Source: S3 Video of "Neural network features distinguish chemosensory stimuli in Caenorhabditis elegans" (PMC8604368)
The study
The authors image calcium in many head neurons of young adult Caenorhabditis elegans held in a microfluidic olfactory chip, deliver chemicals to the nose, and ask whether the activity of the neurons, and the interactions inferred between them, carry information about the stimulus.

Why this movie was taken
It is the example recording for diacetyl, an odorant; sister movies show four other chemicals. One worm of strain ZIM1048 (lite-1(ce314); msmIs4) is shown in greyscale. Its neurons carry a GCaMP calcium indicator, brighter when calcium rises; the paper describes nuclear localisation of such indicators. Non-neuronal spots such as gut granules can also appear in these recordings. Flow at the nose switches between M9 buffer and diacetyl in M9, in seven pulses of 30 s, 1 min or 3 min; a white square at top right marks when the stimulus is present. The diacetyl concentration of this worm (10^-4 or 10^-6 % vol/vol) is not stated. Volumes were taken at 1.09–1.62 per second; the printed clock runs from 0.7 to 1257.9 s (about 21 min). How each volume is displayed and the scale are not given.

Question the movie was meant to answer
Does the fluorescence of the head neurons change over the recording, in which cells, and is any change related in time to the diacetyl pulses?

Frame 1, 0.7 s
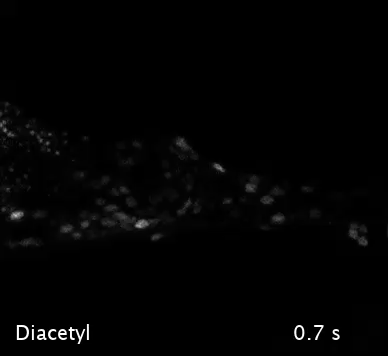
The head nervous system of this worm is in buffer, before any odour: no stimulus square is showing. The head tapers toward the nose. Small granular spots at the opposite, wide end are probably autofluorescent gut granules of the anterior intestine, so that end is posterior. Between them, dozens of separate oval spots fit neuronal nuclei carrying GCaMP, with few processes visible. They crowd along one edge, possibly the ventral ganglia, with other groups further forward and a small cluster nearest the nose.

From other work, diacetyl reaches sensory cilia at the nose and binds ODR-10 on AWA neurons, whose cell bodies lie well behind their endings. Depolarisation opens calcium channels, and interneurons such as AIA and AIY pass the signal toward circuits for forward and backward movement. These circuits also show strong spontaneous activity. The lite-1 mutation reduces responses to the imaging light.

The pulses test which neurons follow odour onset or removal, and which change regardless of it. A few nuclei are already much brighter than their neighbours, including one at the posterior end and one in the crowded group. This could mean higher calcium, but also stronger indicator expression, so this frame gives a baseline and not a measure of activity. No cell can be named from position alone.

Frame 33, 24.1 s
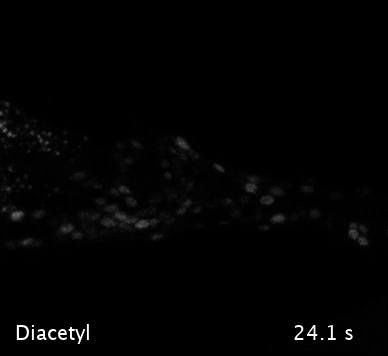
Head neurons are already changing their calcium in plain buffer, since no stimulus square has appeared. Two nuclei behind and within the crowded group brighten together by about 5 s, then both fade almost to background by 9.2 s and stay dim. Their neighbours hold position and remain visible, so movement is an unlikely cause. The shared timing suggests a left-right pair or two cells in one circuit, leaving an active state together as calcium is pumped out. Spontaneous switching of this kind is common in the worm's locomotor command circuits, though a leftover response to the imaging light switching on is also possible, since lite-1 is not its only light-sensing pathway.

The brightest nucleus of the crowded group dims more slowly, most clearly toward 24 s, and one nearer the nose fades early. Their initial brightness therefore probably included raised calcium, although early bleaching may contribute. Odour responses will have to be judged against this ongoing activity.

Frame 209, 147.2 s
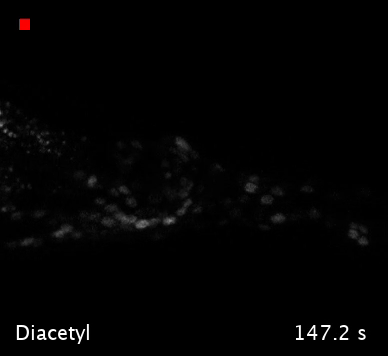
Odour reaches a head network that both responds to it and keeps switching by itself. The mark appears between 58 and 60 s. Its corner differs from the description, so I infer that it means diacetyl. Within about 10 s an elongated nucleus in mid-group, just behind the brightest one, rises nearly threefold, then declines slowly under constant odour. Over the first 6 s a nucleus at the rear of the group, which had been gaining calcium in buffer, falls by half. This fits one cell excited and one inhibited by odour. In other work diacetyl activates AWA with a fast rise and desensitisation, and inhibits AWC and ASK (PMC6894930), but neither cell can be named here.

Slower changes follow. A nucleus just behind the group and one inside the head light up together at about 69 s, and the bright posterior nucleus loses its signal between 71 and 85 s. Either could be downstream of the odour or spontaneous.

At about 145 s, with the odour still on, those newly active cells go quiet, as does the forward nucleus on the opposite edge, while the frontmost crowded nucleus and others jump up. Stationary neighbours make this look like opposed groups swapping activity, probably motor-command circuits.

The brightest crowded nucleus recovers by about 118 s, so its earlier dimming was largely a calcium fall.

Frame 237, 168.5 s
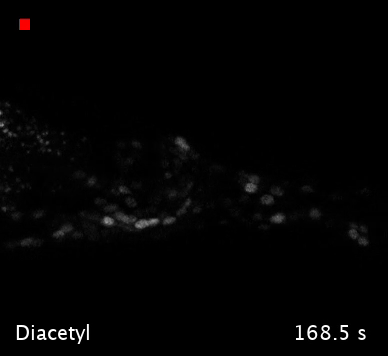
The head network continues its redistribution of activity rather than settling, and it does so under constant odour, with no onset or removal to trigger it. The stimulus has been marked for at least 104 s, so of the planned durations this must be a 3 min pulse.

In the crowded group, the nucleus just in front of the brightest one gains calcium by about 151 s and stays high, while the next one forward dims within the same few seconds. A nucleus at the rear of the group climbs more slowly, mostly from about 154 to 164 s, then holds. The bright nucleus farther back, off the crowded edge, fades, and one near the nose becomes clearer. Opposite changes in stationary neighbours argue against movement or bleaching.

The quick step and slow ramp suggest cells entering a new sustained state, probably through recurrent synapses and gap junctions. Delayed odour effects or sensory adaptation remain possible; later pulses must show whether the pattern repeats.

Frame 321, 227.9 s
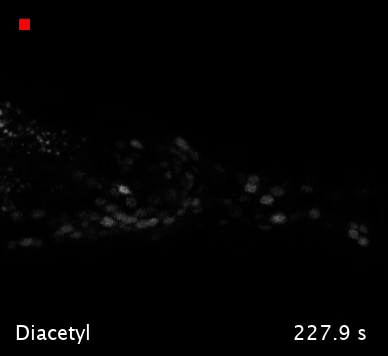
The head network slowly leaves one activity state, then switches quickly, all while the odour is still marked on. From about 177 to 198 s, calcium falls in the brightest crowded nucleus and in the bright one along the opposite edge. The nucleus just in front of the former and the one at the rear of the group stay raised until about 217 s, so members of this group do not decay together. Three nuclei between the crowded group and the nose instead gain calcium gradually during the same state.

Between 217.3 and 227.9 s the two raised crowded nuclei drop, while a nucleus inside the head above the crowded group brightens sharply and another along the opposite edge rises. The more forward cells begin to fall around the switch too, so the state reaches well beyond the crowded group. The cluster nearest the nose holds steady, which argues against bleaching or a focus shift.

These opposed changes again fit competing groups, probably in the locomotor circuits, trading dominance through mutual inhibition. Gradual sensory adaptation could contribute to the slow decline, but no odour step triggers the fast switch. Odour removal, due around 240 s if this is a 3 min pulse, has not yet been tested.

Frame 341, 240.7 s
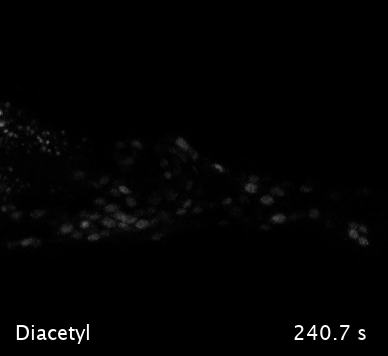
The head network meets its first odour removal while it is already changing state. The stimulus mark disappears between 238.6 and 240.7 s, confirming the 3 min pulse. Before that, the nucleus inside the head that had just brightened peaks near 230 s and decays over about 10 s, so its rise was a transient, with calcium clearance probably overtaking entry. The nucleus just behind the crowded group, active early in the pulse, switches on again by about 232 s and stays raised, while the front and rear cells of the group's bright row fall to baseline.

Along the opposite edge, a forward nucleus starts rising by about 236 s and is bright at 240.7 s. A ventral-edge nucleus just below the rear of the crowded group also begins to brighten at 238.6 s, while the mark is still on, and it had flickered several times earlier in the pulse. Removal therefore probably triggered neither of them. The changes look like an internally generated handover that happens to meet the odour step.

By 240.7 s, no more than about 2 s after removal, no neuron shows a rise that begins with it. A removal response may simply need more time. The nuclei nearest the nose stay steady, which argues against a focus shift.

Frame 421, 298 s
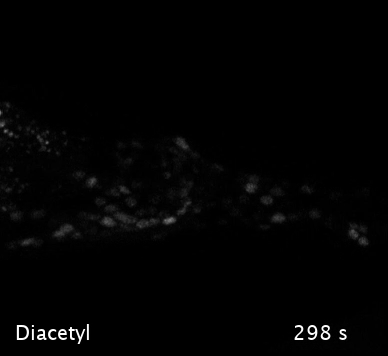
Odour removal evokes a brief, shared response in several neurons, on top of the network's own switching. From about 245 s, roughly 5 s after the mark vanishes, a small nucleus just inside the brightest crowded one rises about fourfold, peaks near 247 s and is back at baseline by 260 s. The nucleus at the rear of the bright row triples by 251 s and decays more slowly. The brightest crowded nucleus and another inside the head rise with them. The rear cell had lost calcium at odour onset, so this probably is rebound after odour inhibition, as in odour-off sensory neurons such as AWC, or activity downstream of them. One removal cannot yet prove it.

As these cells rise, the nucleus just behind the crowded group and its partner inside the head blink off for about 6 s, then return until about 290 s. The off signal may briefly suppress them. The ventral-edge nucleus makes separate bursts near 243, 259 and 275 s and looks spontaneous.

At 295–298 s, still in buffer, the frontmost crowded nucleus and one farther back inside the head jump up, while the forward opposite-edge nucleus fades. That exchange repeats the one near 145 s under odour, so such switches need no odour step.

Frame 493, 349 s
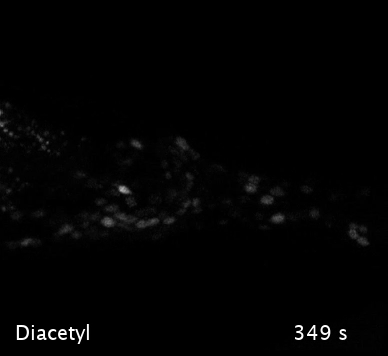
The head network settles into one activity state for about 40 s, then switches abruptly, still in buffer with no stimulus mark. By 306.5 s a nucleus at the rear of the bright row gains calcium while the frontmost one relaxes from its initial peak to a lower plateau. The rear nucleus and one in mid-row then stay raised to about 340.5 s. A large nucleus on the opposite edge peaks near 318 s and declines, as it did early in the previous bout of this state. The more forward opposite-edge nucleus stays dim, so the two belong to opposite states.

Between 340.5 and 349 s the nucleus inside the head above the crowded group flares, and one on the opposite edge rises with it. The raised crowded nuclei begin to dim, and the nucleus farther back inside the head, slowly fading until then, drops almost to background. This resembles the switch at 217–228 s, with nuclei at the same positions. Its return about 108 s after odour removal suggests an internally generated network transition, probably between motor command states, rather than a diacetyl response. Steady nuclei near the nose again argue against a focus shift.

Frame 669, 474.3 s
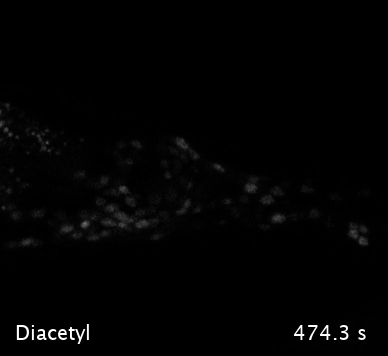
The head network makes two short excursions, settles, and then responds to the second diacetyl pulse. Around 351–360 s and again at 379–389 s, the front cells of the crowded group fall silent, the nucleus just behind the group lights up, and the inside nucleus above it flares. Each time the front group returns within about 10 s. These aborted switches happen in buffer.

From about 391 s the front group holds. The odour mark shows from 420 to 450 s. The elongated mid-group nucleus more than doubles within 8 s of onset, relaxes under odour and returns to baseline within about 5 s of removal. The same nucleus rose at the first onset, so it is now a good candidate for a direct or near-direct odour response.

About 5 s after removal, the small nucleus just inside the brightest crowded one triples and then decays, repeating its first off response. The brightest crowded nucleus rises modestly with it.

A full switch then follows at about 462 s: the inside nucleus flares, the front cells lose calcium, and the nucleus behind the group, ventral-edge nuclei and the forward opposite-edge nucleus brighten. It comes roughly 12 s after removal, so the odour step may have biased it, but similar switches occurred in buffer.

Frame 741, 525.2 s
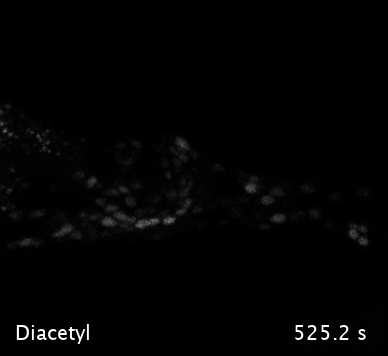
The third diacetyl pulse again drives the same few neurons, while the wider network keeps its state until removal. The mark is on from 480 to 510 s. The elongated mid-group nucleus rises about 2.6-fold within 7 s, relaxes, and returns to baseline by 517 s, so three of three onsets have excited it. The nucleus behind the crowded group, several ventral-edge nuclei and the forward opposite-edge nucleus stay raised under odour.

Within 5 s of removal, the small nucleus just inside the brightest one triples, and the brightest nucleus and the one at the rear of the bright row rise with it. This off response comes before the state exchange and fits the two earlier removals. As it begins, the nucleus behind the crowded group starts to lose calcium, as it did briefly after the first removal.

At about 519 s the frontmost nucleus jumps from background to its peak in a single step, and the one farther back inside the head follows by 523 s. The cells of the opposing state go dim. The second removal was followed by the opposite switch, so removal does not dictate one state. It may release a switch in whichever state it finds, through the off cells, but bouts have also ended in buffer without it.

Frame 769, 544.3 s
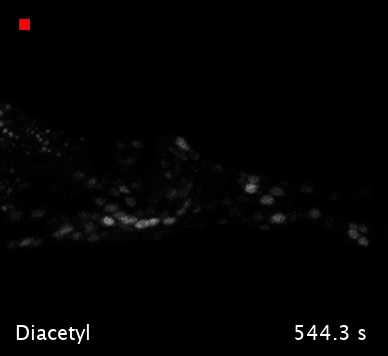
The fourth diacetyl pulse excites the same mid-group neuron as before, while the state set up after the third pulse persists. The stimulus mark returns between 538 and 540.1 s. By 544.3 s the elongated nucleus just behind the bright pair in the crowded group has more than doubled. It has done so within about 10 s of each of four onsets, in whichever network state the odour found, so spontaneous coincidence is now unlikely. It could be a sensory neuron such as AWA or an interneuron downstream of it; flow changes at the nose could also contribute. Two ventral-edge nuclei below the group's rear become slightly clearer, but cells there flicker in buffer too.

Other changes precede the odour. The nucleus at the rear of the bright row steps up between 527.4 and 531.6 s and stays raised, joining the front group's active state, while the one farther back inside the head fades gradually from the start. The bright pair and the nose cluster stay steady, which argues against a focus shift.

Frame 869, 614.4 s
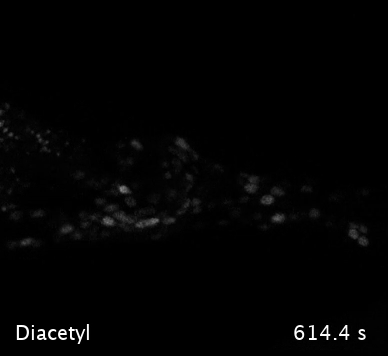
The fourth pulse is followed by another off response, and then, in buffer, the network begins a sharp switch. Under odour the mid-group nucleus peaks near 547 s, relaxes to a plateau by about 557 s and holds it until removal at about 570 s, returning to baseline by 578 s. It therefore reports both onset and presence of the odour, with partial adaptation. The rear member of the bright pair halves within about 20 s of onset, which fits inhibition by the odour.

Within 4 s of removal, the small nucleus just inside that pair triples, and the halved cell recovers most of its signal. Both are down again by about 591 s. The small nucleus has now risen after all four removals. Shared rebound from odour inhibition, or excitation by an odour-off sensory neuron, would explain it.

Between 603.8 and 614.4 s, the nucleus inside the head above the crowded group flares, one on the opposite edge rises, and the rear crowded nucleus dims. This resembles the switches at 217–228 s under odour and 340–349 s in buffer, so it is probably a recurring, internally generated transition. Coming roughly 35–45 s after removal, it is not closely locked to the odour step. Steady nose nuclei argue against a focus shift.

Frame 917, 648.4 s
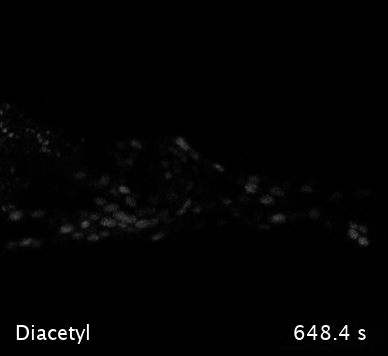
The head network makes a brief false start, reverses, and then switches more fully, all in buffer with no stimulus mark in the sampled frames. By 620.8 s the flare inside the head is subsiding, the front of the crowded group dims and a nucleus at its rear gains calcium. By 627.2 s this has undone itself: the rear nucleus is dim again, while the brightest and frontmost crowded cells recover and stay high at 631.4 s.

At 637.8 s the inside nucleus flares again, the rear nucleus returns and the frontmost cell falls. By 648.4 s the brightest crowded cell is lower, and ventral-edge nuclei, the forward opposite-edge nucleus and one far back are raised. A similar order followed the flare near 230 s, under odour.

The inside neuron is therefore probably active during transitions, perhaps between reversal, turn and forward commands, though the worm's confinement hides any behaviour. The repeat in buffer favours internal dynamics over a delayed odour-off effect.

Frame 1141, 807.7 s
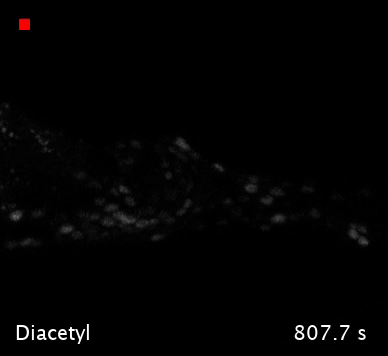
The head network carries the state it entered by 648.4 s through the fifth pulse, then loses part of it at odour removal without handing over. The mark is on from 660 to 720 s, a 1 min pulse. The mid-group nucleus doubles within 8 s, relaxes and returns to baseline by about 729 s.

Within 5 s of removal the small off nucleus triples, and the nucleus at the rear of the bright row more than doubles. The brightest crowded nucleus had been rising since about 690 s and peaks then. As they rise, the nucleus behind the crowded group and its partner inside the head fall almost to background and stay there. The frontmost cell stays silent, while the forward opposite-edge nucleus stays raised, so the opposing group does not take over. These rear cells have now dropped at all three removals that found them active, so the off pathway probably inhibits them.

The sixth pulse, marked from about 780 s, again doubles the mid-group nucleus by 787 s, while the brightest crowded cell halves by about 793 s and the rear cell of the row dims.

The bright posterior nucleus fades between about 665 and 700 s and recovers from about 708 s, before removal. It stays bright in the sixth pulse, so its odour link is weak.

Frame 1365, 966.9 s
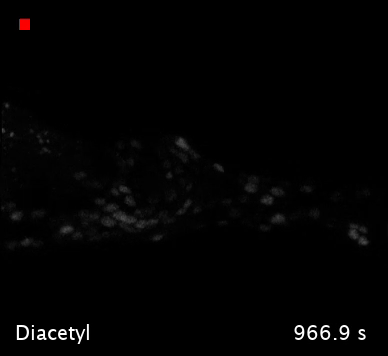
The network stays in one activity state throughout this interval, and the clearest changes are responses to the odour steps. The front crowded cells remain silent, and the forward opposite-edge and ventral-edge nuclei remain raised. The sixth pulse ends at about 840 s, so it lasted 1 min. Within about 6 s the elongated mid-group nucleus loses the calcium it gained under odour and stays at baseline. The nucleus at the rear of the bright row rises more than 2.5-fold, the small nucleus just inside the brightest one rises about fourfold, and the brightest one rises modestly. The small nucleus is back to baseline by about 870 s, while the rear one keeps a low plateau in buffer. This is the same off response as before, without any state switch, so the two can be separated.

The seventh pulse starts at about 900 s. The mid-group nucleus doubles by 907 s and then relaxes, while the rear nucleus loses its plateau within about 5 s, consistent with inhibition by odour. The response at onset is smaller than in the first pulse, which could mean habituation or some bleaching.

The bright posterior nucleus is still high at 913.9 s, but dimmer at 939.3 and 966.9 s. Similar dimming came in the first and fifth pulses but not the sixth, so any odour effect on it is slow and unreliable.

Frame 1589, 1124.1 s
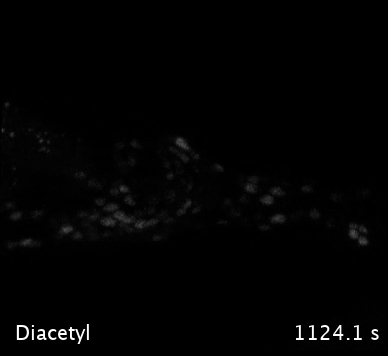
The network keeps its activity state through the rest of the seventh pulse and past odour removal, but removal evokes a strong response in the off cells. The mark disappears at about 1080 s, so this is the second 3 min pulse. The mid-group nucleus has adapted slowly under odour and drops to baseline within about 6 s.

The nucleus at the rear of the bright row, low throughout the pulse, triples by 1088 s and decays to a small plateau by about 1105 s. The small nucleus just inside the brightest one more than doubles with it, and the brightest one rises a little. All three have followed earlier removals, so this is probably calcium entry as odour inhibition is lifted, and not a spontaneous event. The front group stays silent through it, so a large off response does not by itself switch the network.

The first 3 min pulse contained several switches and this one contains none, so long odour exposure does not impose one pattern on the motor-command cells. The posterior nucleus gains only a little after removal and is falling again by 1120 s. The forward opposite-edge nucleus declines slowly, beginning under odour and continuing afterwards.

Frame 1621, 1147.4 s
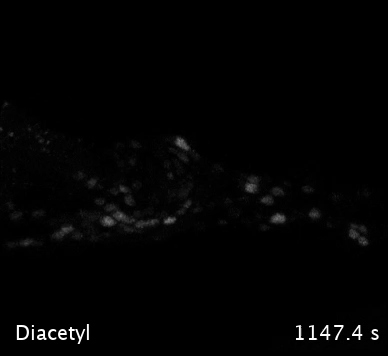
The head network completes a handover in buffer, with no stimulus mark, ending a state it had kept for about 8 min. Within about 8 s, the frontmost crowded nucleus goes from near background to its peak at 1130–1133 s, and the nucleus farther back inside the head switches on with it. Over the same seconds the forward opposite-edge nucleus and a ventral-edge nucleus lose their remaining calcium. The frontmost cell then stays raised, while the inside one slowly fades, and the nucleus at the rear of the bright row climbs more gradually.

The same pair lit up together near 145, 298 and 520 s, so shared synaptic or electrical drive is likely, with inhibition of the opposing group. Their timing does not follow the odour: once about 84 s into a pulse, once within 10 s of removal, and twice, including now, about 50–55 s after it. Spontaneous timing explains this best, with at most an occasional bias from removal.

Separately, several nuclei between the crowded group and the nose brighten gradually, as they did in earlier bouts of this state, while the nose cluster does not, so a focus shift is unlikely to explain the fast exchange.

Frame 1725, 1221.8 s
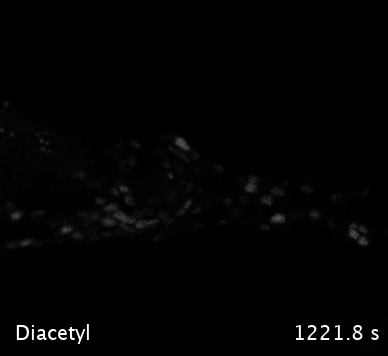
The head network loses activity in one co-active group, in a false start and then a fuller drop, with no stimulus mark. The frontmost crowded nucleus, the bright one at the rear of that group and the nucleus farther back inside the head all dim by 1183.6 s. The crowded pair largely recover by 1196.3 s and hold to 1209 s, while the inside cell regains only a little. By 1221.8 s the frontmost cell is near background, the rear one much dimmer and the inside one almost gone.

Falling, recovering and falling together strengthens the case for shared drive, probably by chemical synapses or gap junctions. A far-posterior nucleus is brighter at 1221.8 s, but the usual opposing group does not clearly light up, so the exchange is at best partial so far.

The final drop comes at least 110 s after odour removal, favouring internal dynamics over an off response. Steady mid-group and nose nuclei argue against bleaching or a focus shift.

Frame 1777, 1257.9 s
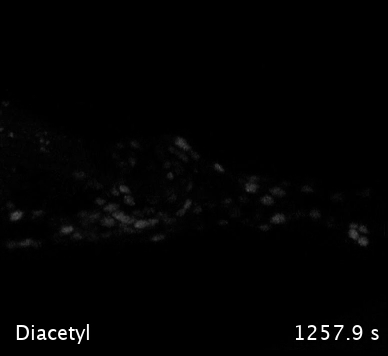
The head network now completes more of its handover in buffer, as members of the opposing group gain calcium after the first group has fallen silent. The forward opposite-edge nucleus and a ventral-edge nucleus below the front of the crowded group start to rise by about 1230 s, are clearly bright by 1238.8 s and stay raised to the end. The frontmost crowded nucleus and the one farther back inside the head remain dim. The delay of roughly 10 s or more suggests release from inhibition followed by slow recruitment, probably through shared synaptic drive, rather than a simultaneous switch.

The bright nucleus farther back on the opposite edge fades gradually while the nose cluster holds, so bleaching alone is unlikely.

This rise starts about 150 s after the last odour removal, with no stimulus mark. Across the recording, two kinds of activity run side by side. The largest coordinated switches recur with or without diacetyl. A small set of neurons near the middle of the crowded group instead follows the odour: one rose at all seven onsets, and others rose after all seven removals. Which named neurons these are, and whether the flow change adds to their response, one worm cannot show.

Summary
In other work, diacetyl activates AWA and inhibits AWC and ASK (PMC6894930), and whole-head recordings contain both onset and removal sensory cells and opposed motor-command groups (PMC13661047). This worm shows a similar division.

A few crowded-group nuclei follow the odour. The wider network alternates between two states. In one, the frontmost crowded nucleus and one farther back inside the head are bright; in the other, the forward opposite-edge nucleus is. Switches occur at about 145 and 228 s under odour and near 295, 462, 519 and 640 s in buffer, with aborted ones near 355, 385 and 620 s. The second state then holds for about 8 min through three pulses, gives way at 1130 s and returns by 1257.9 s. Mutual inhibition between groups, with shared drive within each, probably produces this. The nose cluster stays steady.

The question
Yes: head-neuron calcium changes, and part of the change is locked to the pulses. An elongated mid-group nucleus, just behind the initially brightest one, rises about 2- to 3-fold within 5–11 s of all seven onsets, partly adapts under odour and falls after removal. A small nucleus just inside the brightest one rises about 2- to 4-fold within 4–8 s of all seven removals. The nucleus at the rear of the bright row falls at onset and rebounds at removal; it seems to overlap a second nucleus that follows network state, so state changes partly hide it. The brightest nucleus also rises after removal, less cleanly. They behave like onset and removal cells, but none can be named from position.

The large switches are not reliably tied to odour. However, the nucleus behind the crowded group dropped within about 10 s of all three removals that found it active, so removal may bias the network. Posterior dimming in the first, fifth and seventh pulses is absent in the sixth. One worm, without buffer-to-buffer switching, cannot exclude a response to flow.

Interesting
1. A nucleus inside the head flares six times (near 230, 355, 380, 463, 617 and 639 s), each time as the front group falls silent, always with the same opposite-edge partner. It does not flare when the front group switches on near 1130 s or off near 1215 s. It may report or help one kind of exit, but is not needed for every switch. Identifying it with a NeuroPAL strain, then silencing it, would test this.

2. Handovers can be staggered or abort. The front group falls, largely recovers, then drops by 1221.8 s, before its opponents rise from about 1230 s. This could mean release from inhibition followed by slow recruitment. I am fairly sure of the order, but not the mechanism; slow indicator kinetics may contribute. Faster imaging with optogenetic inhibition of one group would test it.

3. The rebound at the rear of the bright row is larger after longer pulses: about threefold after the two 3 min pulses, less after the two 1 min pulses, and about twofold after the one 30 s pulse where it can be read clearly. Accumulating inhibition or adaptation during the odour could explain this. With five usable events the trend is suggestive; randomised pulse lengths in several worms would test it.

